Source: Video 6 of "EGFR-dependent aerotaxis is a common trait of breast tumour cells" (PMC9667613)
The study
The authors take epithelial cells from fresh human breast tumours, plate them as a small round cluster of about 4,000 cells and confine the cluster under a 6 mm glass coverslip. Respiration of the confined cells uses up oxygen, so an oxygen gradient forms at the edge of the cluster. They test how cells behave in this gradient.

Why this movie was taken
It is part of the tests in extracellular matrix. A cluster of T6 cells (primary cells from one patient's invasive breast carcinoma of no special type, grade 1, HER2 negative, oestrogen and progesterone receptor positive) was covered with Cultrex, a Matrigel-like basement membrane gel, before the coverslip was added. This is a magnified, single-panel, label-free transmitted-light view from an Incucyte time-lapse microscope. Such experiments were followed for about 60 h; the frame interval is not stated and no clock is printed. Scale bar 250 µm. A blue line is overlaid on at least the last frame; the paper does not explain it.

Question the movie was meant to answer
What do confined tumour cells do when they are surrounded by matrix, and how are they arranged over time?

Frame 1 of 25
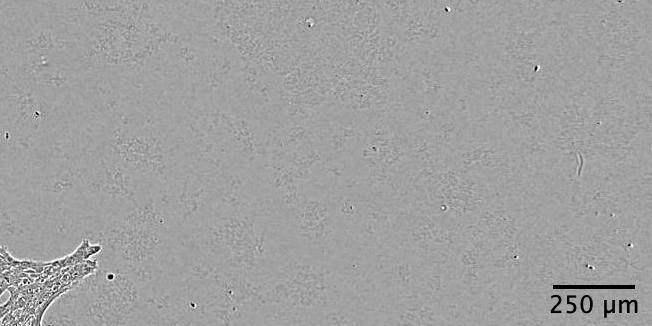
These are carcinoma epithelial cells from a grade 1, hormone-receptor-positive breast tumour, packed into a cluster, covered with basement membrane gel (laminin and collagen IV, which cells can bind through integrins) and trapped under glass. Oxygen can reach them only by diffusing in from the coverslip's edge, so their mitochondria use it faster than it arrives and oxygen should rise outward from the cluster. Epithelial cells in general stay joined by cadherin junctions, and can migrate as a group when front cells pull on the matrix and followers keep contact. The experiment asks whether confined cells leave through matrix, and whether they go singly or together.

At this moment the tumour cells are cohesive: only a corner of the cluster is in view, a densely packed arm several cells wide that ends in a few short, blunt projections. Those tip cells are probably candidate leaders, though one frame cannot show movement. The arm's smooth, inward-curved flanks suggest that the border cells are under tension between anchored points, perhaps through contractile actomyosin. Beyond the tip, more than a millimetre of gel holds no recognisable spread cells, only scattered specks that are probably debris, so there is room to record any outward invasion. Oxygen itself is not imaged here.

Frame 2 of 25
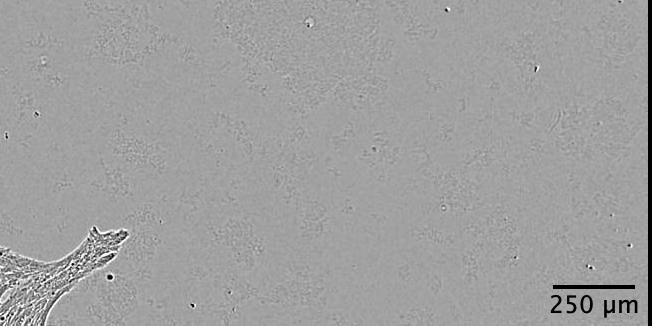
The tumour cells are invading the gel-covered space as a cohesive strand. The tip has advanced roughly 90–100 µm outward, several cell lengths, while the scattered specks just ahead stayed in place, so the cells moved rather than the field drifting. This supports the tip cells as candidate leaders: they still carry blunt, forked projections and no cell has detached ahead of them.

Behind the tip, the cells now look more elongated and lie along the strand's axis, and the strand has lengthened without a visible gap. That fits followers being drawn forward through cell–cell junctions while front cells grip laminin or collagen IV and pull, though neither adhesion nor force is imaged. Cell division could add length, but such a rapid shift of the whole tip points mainly to migration. The outward direction fits the expected rise in oxygen, yet free space ahead could guide the cells equally well.

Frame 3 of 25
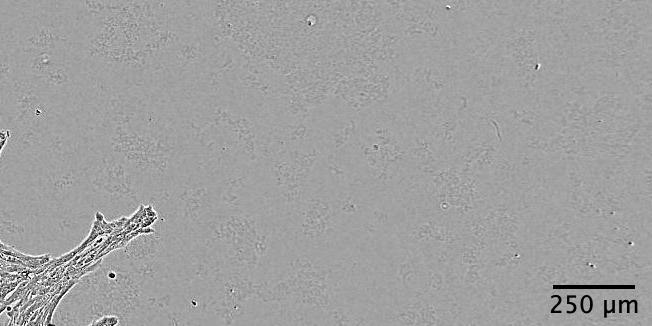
The tumour cells are invading at several points along the cluster's border, and each front is still a group. The first strand's tip has gone roughly another 100 µm, about the same as in the last interval, so its advance is sustained. The side projection behind it moved outward only about half as far, widening the fork. Unequal speeds like this suggest that a few front cells set the pace, probably where their grip and protrusion are strongest.

Two more compact cell tips have come into view, one farther along the border and one beside the strand's base. They are probably fronts of neighbouring strands, although their connections lie outside the field. A small point has also formed on the strand's inward-curved flank, perhaps a new protrusion.

The strand remains continuous, its cells aligned along its length, and no single cells have separated ahead. Several fronts heading outward fit a cue around the whole cluster, such as oxygen, but crowding behind and free space ahead remain possible.

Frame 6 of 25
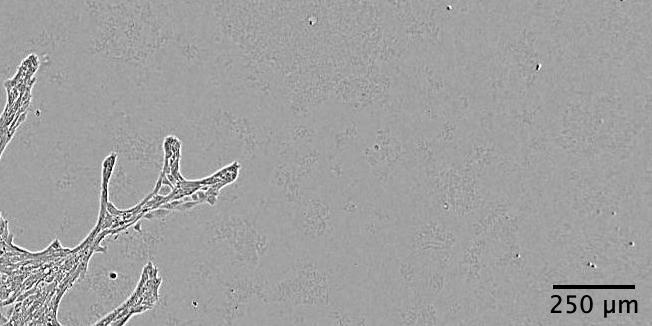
The tumour cells are now branching as they invade. The main strand's tip first broadened, then its front cells diverged into two arms, suggesting that separate leader groups pull in different directions while sharing followers. The farther arm kept the earlier pace, roughly 100 µm per frame. The older side projection has drawn out into a slender branch, only one or two cells wide, with an elongated cell body at its end.

The shared stalk has narrowed, and a small cell-free opening has appeared at the new fork. Cells there are probably being stretched and rearranged as the arms pull apart, with supply from behind not quite keeping up. Their junctions evidently hold, since no cell has broken away. The smooth arcs between branches fit tension along the border.

The two neighbouring tips have extended into multicellular strands, supporting the earlier guess. Their outward growth still fits oxygen, but branches pointing in different directions suggest that local grip or spacing between fronts also steers them.

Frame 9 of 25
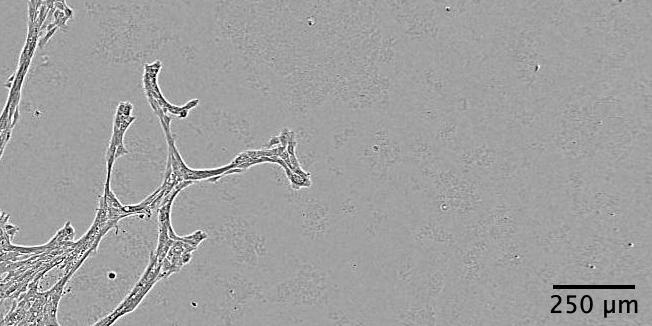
The tumour cells are turning separate invading strands into a connected network. The neighbouring strand reached the main strand's flank and joined it near the fork, while another part of its front points outward. The join now looks continuous and taut, suggesting new cadherin junctions rather than mere overlap, though junctions are not labelled. Cells therefore do not simply avoid neighbouring strands, which weakens spacing as a steering cue.

Branching repeats through tip splitting: the upper arm's tip broadened, then divided into two diverging groups, and the far arm followed. The far tip covered about 90–100 µm per frame before slowing as it split, probably because its front cells began pulling in opposing directions.

The small opening at the fork closed, so the cells there rearranged rather than tearing. A slender side projection under the far arm also appeared and was drawn back. The stalks are now only one or a few elongated cells wide, yet hold, consistent with tension carried through strong cell–cell adhesion.

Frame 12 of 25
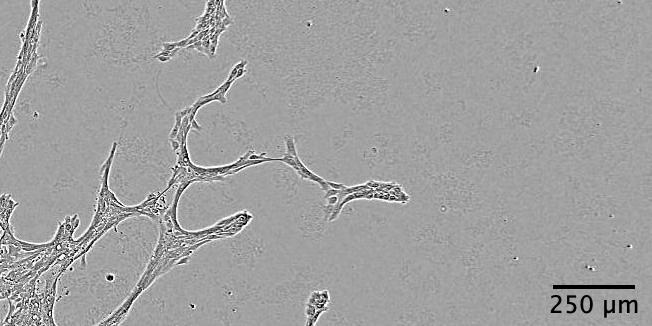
The tumour cells are now exchanging and shedding groups: the network breaks at its thinnest points, while each front stays collective. The head of the main strand's older side projection pulled free of its stalk and merged with the upper arm's front. The stalk shrank back to a short spike, as expected when tension is released. The merged group advanced, drawing its link to the upper arm into a thread, then separated completely; a faint curved line, perhaps a retraction fibre or matrix track, remains along its path. This corrects my view that the narrow stalks hold: front-cell traction can probably exceed their adhesion, although the leaving cells stay joined to each other.

Cells left on the upper arm rebuilt a tip that is moving outward. The far front resumed roughly 100 µm per frame, although its stalk has thinned to a strand perhaps one cell wide, probably the next weak point. The main strand's original stalk has also thinned to a thread at the earlier join, where small particles gather, perhaps fragments of dying cells. The lower branch advanced about half as fast.

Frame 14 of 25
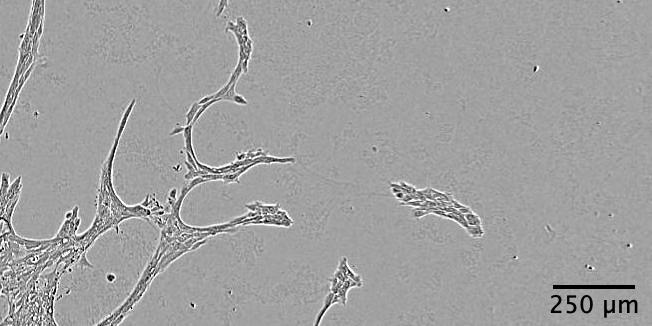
The leading tumour cells have now broken away from the main strand as a self-contained migrating group, at the thinned stalk I had flagged. The link first drew out to a thread, then parted. The group's front kept moving at roughly 130 µm per frame, while its freed rear closed up about 300 µm in the last interval, shortening the train from about 490 to 320 µm. That fits trailing cells letting go of the matrix and being reeled in by stored tension and cell–cell adhesion, and none was left behind. A faint line along its path is probably a retraction fibre or matrix track.

Because the group keeps its pace without a stalk, pushing from crowded cells behind is not needed to drive it; traction and polarity are probably its own.

The main strand's original stalk also parted at the particle-filled join, so the far and upper arms now hang on the neighbouring strand: an earlier fusion has become their main support.

The stumps recover: cells on the broken arm extend a slender new tip, and the side projection's short spike lengthens again, so leadership is probably replaceable. The lower branch gathers a broad head on a thinning stalk, probably the next group to separate.

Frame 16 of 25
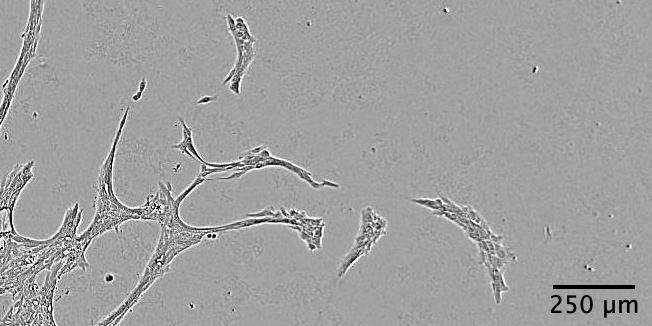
The tumour cells are now separating at several stalks, and for the first time some leave as singles or pairs. The upper arm's front came off as a compact group, leaving one spindle-shaped cell alone behind it, and two cells parted from the tip of the side projection's spike, which shortened. So junctions can fail even between individual cells, which qualifies my view that leaving cells stay joined. A group arriving on a stalk from outside the view also broke free and closed up its rear. The lower branch I expected to detach still holds, fanning its head on a thinner stalk.

Detachment does not guarantee advance: the upper group has made almost no net progress. The far group keeps moving, but its front has turned sideways and its rear has drawn out a point, stretching it to roughly 430 µm. Its two ends may be pulling apart, and such turning argues against oxygen direction alone steering it. The far arm's new tip advances near the group's former track, possibly using it as a guide.

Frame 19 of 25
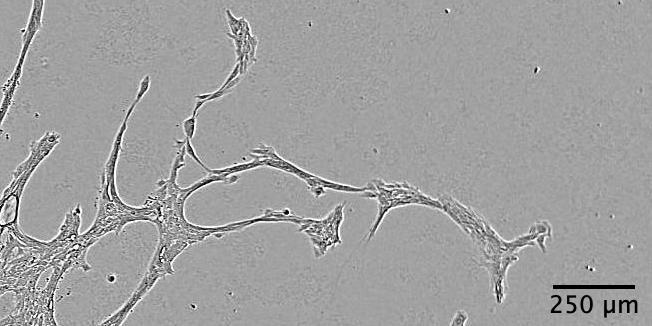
The tumour cells are now rejoining, so the separations I described were largely reversible. The far arm's slender tip cell and the loose middle group closed the gap between them, while that group and the far group's pointed rear reached toward each other. All three became one continuous strand within two frames. The joint between the middle and far groups has since thickened most, probably through re-formed cadherin contacts. The lone spindle cell apparently merged with the upper group's rear, which then stretched back as a chain of elongated cells and reconnected with the upper arm's remnant. The side projection's spike likewise lengthened and took back the cells beyond its tip. A new finger from the particle-filled join has also grown up to the upper arm's remnant.

Such backward reaching cannot be explained by oxygen alone. Cells may find each other along tracks, through tension in the matrix, or by secreted signals; none is imaged.

The far group's front has split, one arm extending outward while the other has stalled. The lower branch still holds, contrary to my prediction, and its fan-shaped head advances slowly.

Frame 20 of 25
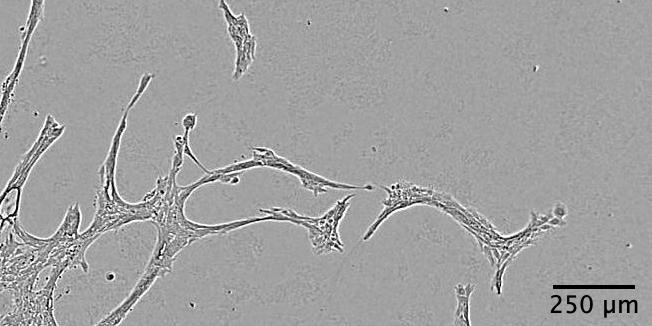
The tumour cells are breaking links they had only just re-formed, so rejoining can be as provisional as separating. The upper group has left its chain: its trailing cells closed up about 140 µm in one interval while its front moved out of view, and the cells nearest the branch stayed behind, one now rounded on a thin process. That fast rear recovery fits elastic recoil plus cadherin cohesion once the weakest junction failed. The rounded cell may have lost its grip on the matrix or be entering division.

The far arm's tip has also come off the middle group, leaving a gap of roughly 35 µm, while the middle and far groups stay merged. The slender link failed and the thickened one held, so breadth of contact may decide which lasts. The merged body forms a taut arch from its pointed rear, which is the old middle group's trailing end, to its two front arms, probably because these ends pull against each other, which would load the slender joint.

Elsewhere invasion stays collective. A forked front from below the field advances about 90 µm, and the strand nearest the cluster gains roughly 55 µm. The lower branch still holds.

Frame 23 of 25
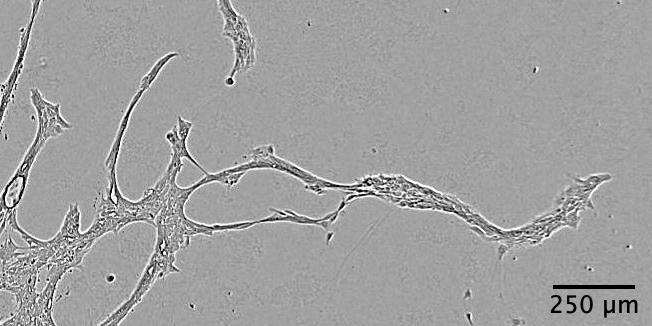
The tumour cells have re-formed the broken link and closed the network into a loop, so some links break and mend repeatedly. The far arm's tip cell recontacted the far group, while the lower branch's fan-shaped head stretched sideways to the same joint. Most head cells then moved into it, probably passing along new cadherin contacts, leaving a thin bridge and one small detached cell or fragment. I expected that head to leave as a free group; instead it was recruited.

Nearer the cluster, the finger from the old join fused with the cells left on the upper arm's remnant. It closed a small triangular gap and thickened, so some new links strengthen.

The far group's internal tug-of-war also resolved. Its stalled arm was pulled in quickly, the pointed rear was absorbed more gradually, and the surviving outward arm gained roughly 170 µm over three frames. Probably one polarised front now dominates and followers align behind it.

Other fronts diverge: the strand nearest the cluster fans into two points, the spike lengthens, but the forked front from below withdrew, leaving small rounded or spindle-shaped bodies. Outward advance is therefore reversible.

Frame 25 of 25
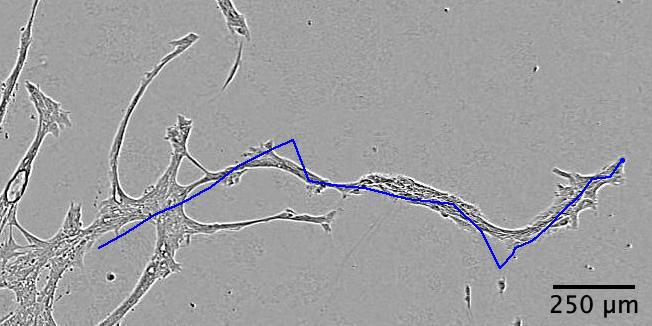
The network has opened again: the thin bridge from the lower branch parted within one interval, so the loop I described was transient. Its cells were divided between the two sides: the branch ends in a blunt forked tip, where the small detached cell has apparently rejoined, while the far group absorbed the rest. The far arm's joint still holds although its neck is only one or two cells wide, so width alone does not decide which links last. The triangular link near the old join also persists.

The far group's front gained roughly 60 µm but sent a new projection sideways and backward, so my single dominant front was too simple. The spike gained about 85 µm. At the departing upper group's rear, a round cell is gone and a separate long spindle cell lies there, suggesting respreading rather than division.

The last frame shows no further motion because it repeats the same moment beneath the line, which appears to trace successive leading tips. Its ends lie about 1.6 mm apart, and its sharp turns probably mark a split front handing the lead from one tip to the other: net invasion was outward and mainly collective, with replaceable leaders and reversible links. Oxygen fits that bias, but remains untested here.

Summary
Breast carcinoma cells under glass and basement membrane gel left their cluster as cohesive strands. Leader groups probably pulled through integrins while cell–cell junctions drew followers along. No clock is printed, so times are frame numbers; a companion movie of T6 cells in the same conditions is clocked at 2 h per frame, and if that holds here the 24 distinct frames span about 46 h and 100 µm per frame is about 50 µm per hour. In frames 1–3 the first tip advanced about 100 µm per frame, and by frame 6 it had forked. By frame 9 a neighbouring strand had joined. Stalks then thinned and parted: the side projection's head left by frame 12, the main strand's original stalk broke at the join by frame 13, and by frame 14 the leading group travelled alone at about 130 µm per frame while its rear closed up rapidly. A few singles and pairs separated by frame 16. By frame 19 most pieces had reconnected; some links then broke (20), re-formed into a loop (23) and opened again (25), while others thickened and stayed. Net advance was about 1.6 mm. Traction and junction strength probably compete, so links yield and mend while outward invasion continues.

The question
The movie answers the descriptive question clearly for this field: matrix-covered tumour cells invade outward, mainly as multicellular strands (frames 1–6) that branch, fuse, release cohesive groups (12–14) and rejoin (19, 23). Single cells are rare (16, 25). The arrangement is a changing network of elongated, aligned cells with replaceable tips, rather than a sheet or dispersed cells. In the companion whole-cluster movies, T6 strands radiate on all sides (median reach about 0.9 to 2.1 mm from the centre in 60 h), whereas non-tumour MCF10A cells under the same gel and glass barely spread (about 0.7 to 0.8 mm). MCF10A cells do migrate toward oxygen when confined in liquid (PMC6208388), so getting out under gel seems to need an ability these tumour cells have. The movie only partly addresses why they go outward. The bias fits an oxygen gradient, but oxygen is not imaged, there is no unconfined T6 control in gel, and free space could guide cells too. Sideways turns and backward reaching (16, 19) show that other cues also act. One flat view cannot show whether cells pass through the gel or slide between gel and plate, and one patient's cells cannot establish generality.

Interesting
1. Detached groups keep moving and later rejoin (frames 14–19). This could mean that each group carries its own polarity and that cells find one another along tracks, matrix tension or secreted signals. The behaviour is clear; the mechanism is a guess. Test by laser-cutting stalks, labelling collagen IV and laminin, and blocking E-cadherin.

2. Competing arms within one group resolve as one is pulled in (19–23), and broken stumps grow new tips (14). Leadership may be set by local traction and be replaceable. I am fairly confident of the events, less of the force explanation. Test by traction microscopy, Rac or myosin reporters, and ablation of tip cells.

3. A smooth, dark-rimmed bright oval, roughly 100 µm long, sits within the strand nearest the cluster. It enters the view by frame 14 and is carried outward with the strand by frame 25. Open gaps between strands match the empty gel, so this looks different from a gap. Similar bright, dark-rimmed cavities appear in the companion T6 movie at about 30–36 h and seem to fuse. It could be a lumen, since mammary epithelium can form lumens in this kind of gel, a large fluid vacuole, or a trapped bubble. Confidence is low. Test by confocal imaging of apical and junction markers.

